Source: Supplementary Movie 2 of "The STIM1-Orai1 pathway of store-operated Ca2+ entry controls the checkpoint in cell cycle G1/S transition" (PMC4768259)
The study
The authors synchronise cultured cells at different cell cycle stages and ask how calcium entry triggered by emptying the endoplasmic reticulum (ER) calcium store relates to cell cycle progression. STIM1 is a calcium sensor protein in the ER.

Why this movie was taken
It is one of a pair, filming cells at G1/G0 (Movie 1) and at S phase (this one). A human cervical cancer SiHa cell stably expressing EGFP-STIM1 (green) is filmed in S phase; the paper's S-phase protocol is 72 h without serum, then 4 h in 10% serum. Imaging is by TIRF, which shows only fluorescence within about 100 nm of the plasma membrane at the coverslip. Thapsigargin (2 µM), which blocks the ER calcium pump and so depletes the ER store, is added at 2 min. Single panel, one frame every 5 s; the printed clock (min:s) runs from 00:00 to 11:55, although the legend says 10 min. Scale bar 10 µm.

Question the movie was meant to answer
Does the EGFP-STIM1 signal near the plasma membrane change after thapsigargin in an S-phase cell, and if so how, when and for how long?

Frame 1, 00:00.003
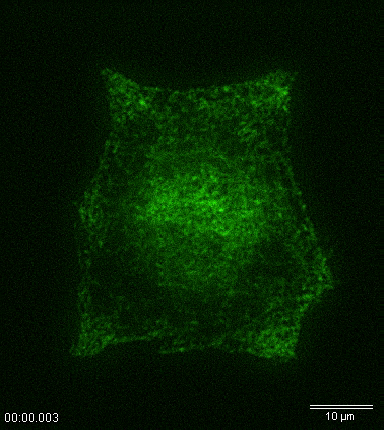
This SiHa cell carries its calcium sensor, EGFP-STIM1, in the membrane of the ER. STIM1's luminal EF-hand binds calcium while the store is full. From other work, when the store empties STIM1 loses that calcium, oligomerises, extends its cytosolic domain and becomes trapped where the ER lies within tens of nanometres of the plasma membrane; there it gathers Orai channels and opens them, so calcium enters and the SERCA pump can refill the store. Thapsigargin will block that pump, so leak should drain the ER without refilling, testing whether an S-phase cell can still move STIM1 to these junctions and hold it there.

For now the cell looks at rest, with its store presumably full. STIM1 is spread through a fine, faint ER meshwork, with only a few scattered brighter grains rather than a field of distinct puncta. The signal is stronger at the spread corners and along the margins, where the thin cell probably holds its ER close to the coverslip-side membrane. The broad, hazy central signal probably comes from dense ER around the nucleus, some of it perhaps lit from deeper than the ideal TIRF layer, so it need not mean STIM1 is engaged there. S phase itself rests on the serum protocol; nothing in this frame reports it.

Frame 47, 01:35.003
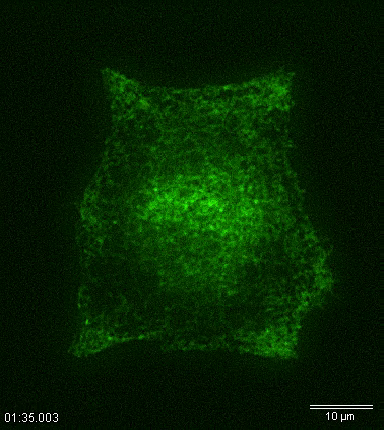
The cell is still at rest, with thapsigargin not due until 2 min, and STIM1 stays dispersed in the ER, as expected if SERCA is balancing the leak and keeping the store full. The broad distribution holds for the whole interval: dense central ER, stronger signal at the spread corners, no field of puncta. The cell outline also barely moves.

Within that steady pattern the fine mesh keeps rearranging. Individual grains brighten, fade or shift, and one at the base of a corner stays recognisable for over a minute before becoming more diffuse. This is probably ordinary ER remodelling, with tubules moving in and out of the thin illuminated layer. In other cells, resting STIM1 also rides growing microtubule tips through EB1, but these frames cannot separate that from tubule movement or noise. A response to store depletion will therefore have to exceed this turnover, as many spots that brighten together and persist.

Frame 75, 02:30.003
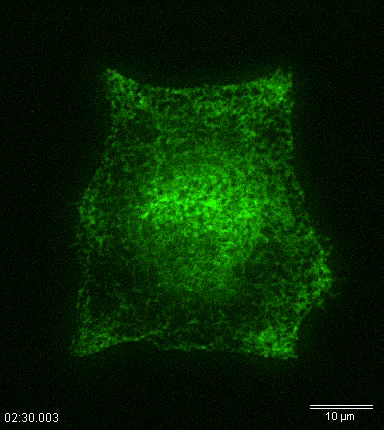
In the first half-minute after thapsigargin is due, the cell brings more STIM1 signal into view near the coverslip-side membrane but does not yet cluster it. The signal creeps up slightly before 2:00, then climbs by just over a quarter in the next 30 s. It does so in about the same proportion in the dense central ER and in the peripheral mesh, so the centre gains most only because it holds the most STIM1. The strands become brighter without becoming more clumped: STIM1 still follows the ER network, with no field of lasting puncta.

With SERCA blocked, the store can empty only as fast as calcium leaks out, so a lag before clustering is expected. In other cells, STIM1 oligomerises as luminal calcium falls, before it gathers at ER–plasma membrane junctions. The rise could therefore be the first STIM1 or ER moving closer to the membrane. However, a gain that starts with the drug addition and lifts the whole footprint alike could equally be a small focus shift. Continued growth into discrete, stable spots would favour recruitment.

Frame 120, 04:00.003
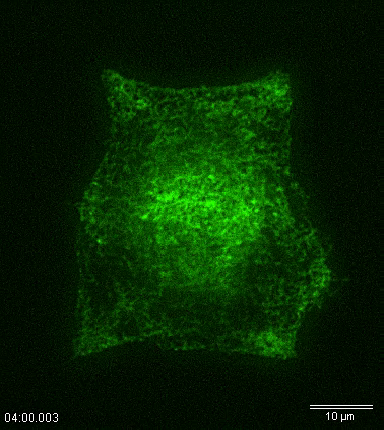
Two minutes after thapsigargin was due, this S-phase cell has still not gathered STIM1 into a field of lasting puncta. The rise seen at 2:30 runs on to about 2:45, when the signal across the whole footprint is roughly half again its resting level, and then eases by about a tenth by 4:00. The central ER holds most of the gain, with a few more distinct grains and short strands, while STIM1 elsewhere still follows the mesh. A brightening that comes and partly goes without clustering weakens the idea of strong recruitment, though it does not exclude a small early step.

The mesh between the central ER and the bulging side margin becomes clearly sparser and dimmer after 2:45, losing about a quarter of its signal, while a patch of mesh near the opposite lower corner brightens. ER tubules probably moved out of the thin illuminated layer in one place and into it in the other; bleaching alone would not do both, although slight focus drift or tilt could contribute.

In other cells, puncta often form within a few minutes of thapsigargin. Slow calcium leak could still explain the delay, as could weak STIM1 trapping; without a readout of store calcium, these frames cannot separate them.

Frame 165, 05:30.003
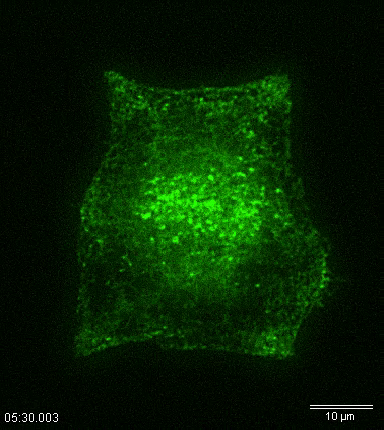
This S-phase cell is now moving STIM1 into discrete puncta at the coverslip-side membrane, as expected when the store has run low. Little changes until about 4:30. Grains under the cell centre then sharpen from about 4:45, and by 5:00-5:30 they are many compact spots. Several stay in place throughout that last half-minute, exceeding the resting turnover. Others appear toward the upper margin and sparsely elsewhere.

The mesh between the spots keeps about the same brightness while the spots stand out more and more. A focus shift would not readily brighten spots and spare their surroundings, so STIM1 is probably concentrating in clusters trapped at ER–plasma membrane junctions. Since the lit mesh does not visibly drain, the clusters probably take only a small share of it, or it is resupplied from deeper ER.

The lag of nearly three minutes now fits slow calcium leak followed by cooperative oligomerisation, and makes failed trapping, raised at 4:00, less likely. The strongest response is central, so at least part of that ER does lie close to the membrane. Orai opening and calcium entry are not reported here.

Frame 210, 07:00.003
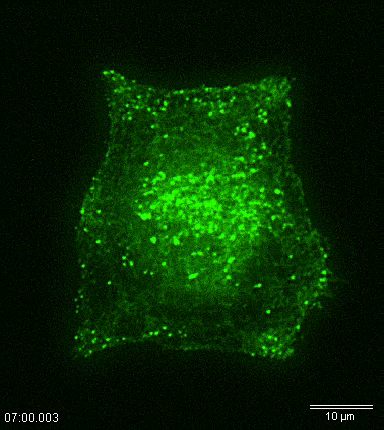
This S-phase cell now holds STIM1 at ER–plasma membrane junctions across its whole footprint, not just under the centre. The central puncta formed first and keep growing and brightening. From about 5:40, discrete puncta also build up at the corners, along the margins and in the sparse ER between, becoming sharp by 6:30-7:00; a typical peripheral spot runs roughly 40-60 s behind a central one. Many stay put as they brighten: faint grains below the central field and near an upper corner become compact, lasting spots. That favours a diffusion trap, with STIM1 oligomers moving through the ER membrane and being caught at fixed contacts, over whole clusters travelling in.

The ER lumen is largely continuous, so the later peripheral response probably reflects less local ER and STIM1, or fewer ready contacts, rather than later depletion. The whole footprint gains signal, by roughly an eighth since 5:30, and the haze and mesh between puncta brighten slightly too. STIM1 is therefore probably being supplied from deeper ER, not just redistributed within the lit layer. There is no sign of reversal five minutes after thapsigargin, as expected if SERCA stays blocked and the store cannot refill.

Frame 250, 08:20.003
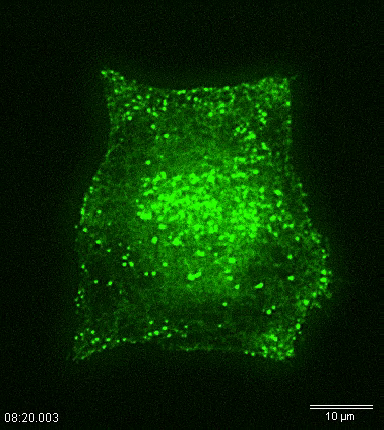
This S-phase cell is still recruiting STIM1 strongly, and the growth has shifted from the centre to the periphery. The signal over the whole footprint rises by about 15% since 7:00, at least as fast as between 5:00 and 7:00. Most puncta stay where they were, including isolated ones beneath the lower centre. Those outside the central field gain most, along the bulging side margin and in the sparse lower ER, where new spots also appear. The puncta there cover about a third more area than at 7:00. Growth at fixed sites supports the diffusion trap, and the new spots suggest that some contacts are still forming or only now catching enough STIM1 to be seen.

Under the centre the puncta hardly spread further, probably because junctional space there is filling; the signal is also close to display saturation, so further gain could be hidden. The haze and mesh between puncta brighten as well. More ER may be coming to lie along the membrane: in other cells, STIM1 expands cortical ER after thapsigargin, as it does in HeLa cells at natural STIM1 levels (PMC4406124). A small focus change could add to this.

A few clusters near the upper side rearrange or dim slightly, but there is no general dispersal more than six minutes after thapsigargin, consistent with a store that cannot refill.

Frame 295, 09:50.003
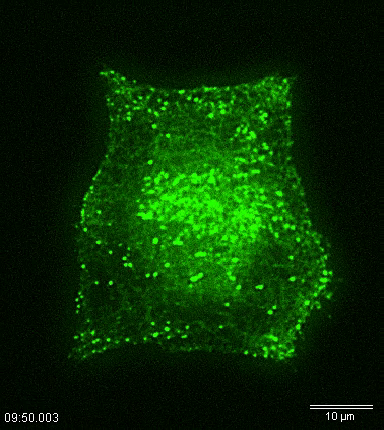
This S-phase cell has reached a plateau, holding STIM1 at established ER–plasma membrane junctions nearly eight minutes after thapsigargin was due. Recruitment carries on after 8:20 but levels off at about 9:00, with the signal near the membrane at roughly twice its resting value. Most puncta keep their positions relative to one another, including the sparse ones beneath the centre and those along the side margins, and there is no further wave of new spots. This fits a store that stays empty because SERCA is blocked, with STIM1 capture and escape roughly in balance.

The junctions still remodel locally. Two touching clusters below the central field look like one elongated patch at 8:20, separate enough to be told apart around 9:00-9:30, and run together again by 9:50. Neighbouring contacts are probably shifting at the limit of resolution rather than merging. In the dense central field, near-saturated display would hide similar changes. A few peripheral and upper puncta look slightly smaller or dimmer while others grow, so this is local turnover and not a sign of general STIM1 release.

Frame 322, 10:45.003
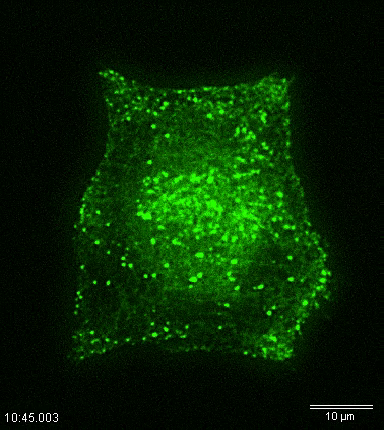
This S-phase cell still holds STIM1 at its ER–plasma membrane junctions almost nine minutes after thapsigargin was due, although its signal has stepped down from the plateau. The whole footprint dims by about a tenth, mostly between 9:55 and 10:35, and then levels off. The haze under the centre and the mesh elsewhere lose similar fractions, while puncta keep their contrast better, so that crowded central clusters become easier to tell apart. Isolated puncta below the centre and along the bulging side margin keep their places and stay bright.

If STIM1 were returning to a refilled ER, the puncta should dissolve while the mesh regains signal, and the mesh dims instead. Bleaching should be steady rather than confined to some 40 s, so a slight focus change is the simplest explanation; loss of STIM1 or ER from the lit layer into deeper ER remains possible. In other cells, SARAF can slowly dampen STIM1 activity, but nothing here tests that.

The elongated patch below the centre is again two spots, so those junctions touch and separate rather than merging for good.

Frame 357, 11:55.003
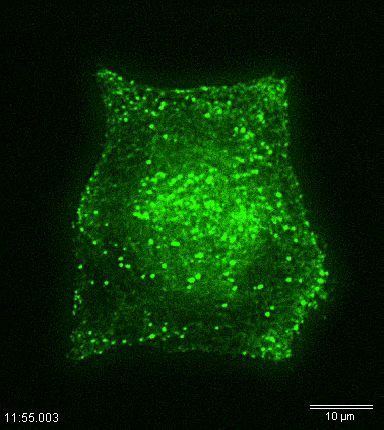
This S-phase cell ends the recording with STIM1 still held at its ER–plasma membrane junctions, almost ten minutes after thapsigargin was due. Isolated puncta below the centre, the pairs near the lower centre and the cluster along the bulging side margin remain recognisable throughout. A few small puncta toward the opposite side margin weaken while most of their neighbours hold, so individual junctions still lose or exchange some STIM1, but there is no general return to the resting mesh.

The dimming seen at 10:45 does not continue. From about 11:10 the signal recovers by several per cent across the footprint while the puncta persist, which fits a small focus change better than bleaching or the start of STIM1 release.

Overall, STIM1 clusters after a lag of nearly three minutes, builds over roughly the next four, then stays clustered to the end, as expected if SERCA block keeps the store empty. Whether calcium enters, and whether this differs from G1/G0, this movie alone cannot show.

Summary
STIM1 senses calcium in the ER. From other work, when the store empties it oligomerises and becomes trapped at ER–plasma membrane junctions, where it opens Orai channels. Thapsigargin blocks SERCA, so leak should drain the store without refilling.

In this S-phase SiHa cell, STIM1 stayed dispersed in a shifting ER mesh until 2:00, when the drug was due. The whole footprint then brightened by up to about half over rest by 2:45, without clustering, and eased by about a tenth by 4:00; recruitment or a focus shift could explain this. From about 4:45, STIM1 gathered into lasting puncta under the cell centre, and from about 5:40 also at corners and margins. By 7:00 puncta covered the footprint. Growth continued, mainly in the periphery, to a plateau from about 9:00. The signal dipped by about a tenth after 9:55 and partly recovered after 11:10, probably through focus. Puncta persisted to 11:55 without a general return to the mesh. The lag probably reflects slow leak plus cooperative oligomerisation, and the persistence a store that cannot refill.

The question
Yes: after thapsigargin, STIM1 near the plasma membrane increases and changes from a mesh (0:00, 2:30) to many discrete, brighter puncta (7:00). Clear clustering starts about 2 min 45 s after the drug was due and builds until about 9:00, when total signal near the membrane is roughly twice that at rest. Clustering lasts to the end (9:50, 11:55), about seven minutes after onset. The movie answers this clearly for redistribution and approximate timing, but only partly for size and duration: central signal nears display saturation, focus may shift, and recording stops before any reversal. It shows one cell, with no vehicle control, stage marker or calcium readout, so it cannot establish an S-phase-specific effect or calcium entry.

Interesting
First, STIM1 clusters under the centre roughly 40-60 s before most of the periphery, even when each punctum is judged against its own final brightness. Denser ER or more ready-made contacts there could explain this; central saturation makes the exact lead uncertain. I am moderately confident of the order, not the cause. Imaging luminal calcium and a contact-site marker with STIM1 would test it.

Second, many puncta brighten and remain at nearly fixed sites, while the mesh between them does not drain and later brightens too. This suggests STIM1 is captured at stable contacts and supplied from deeper ER, perhaps with growth of cortical ER, which thapsigargin causes in other cells (PMC4406124). I am fairly confident of the stability, less of the supply, and cannot say that contacts existed beforehand. Labelling contacts and ER before the drug, with photobleaching of single puncta, would show whether sites pre-exist, grow and exchange STIM1.

Third, two clusters below the centre look joined at 8:20, separate around 9:00-9:30, joined at 9:50 and separate again from about 10:10. Contacts may touch without fusing, or the spots may simply cross the resolution limit; confidence is low. Faster super-resolution imaging of STIM1 and Orai1 would distinguish these.

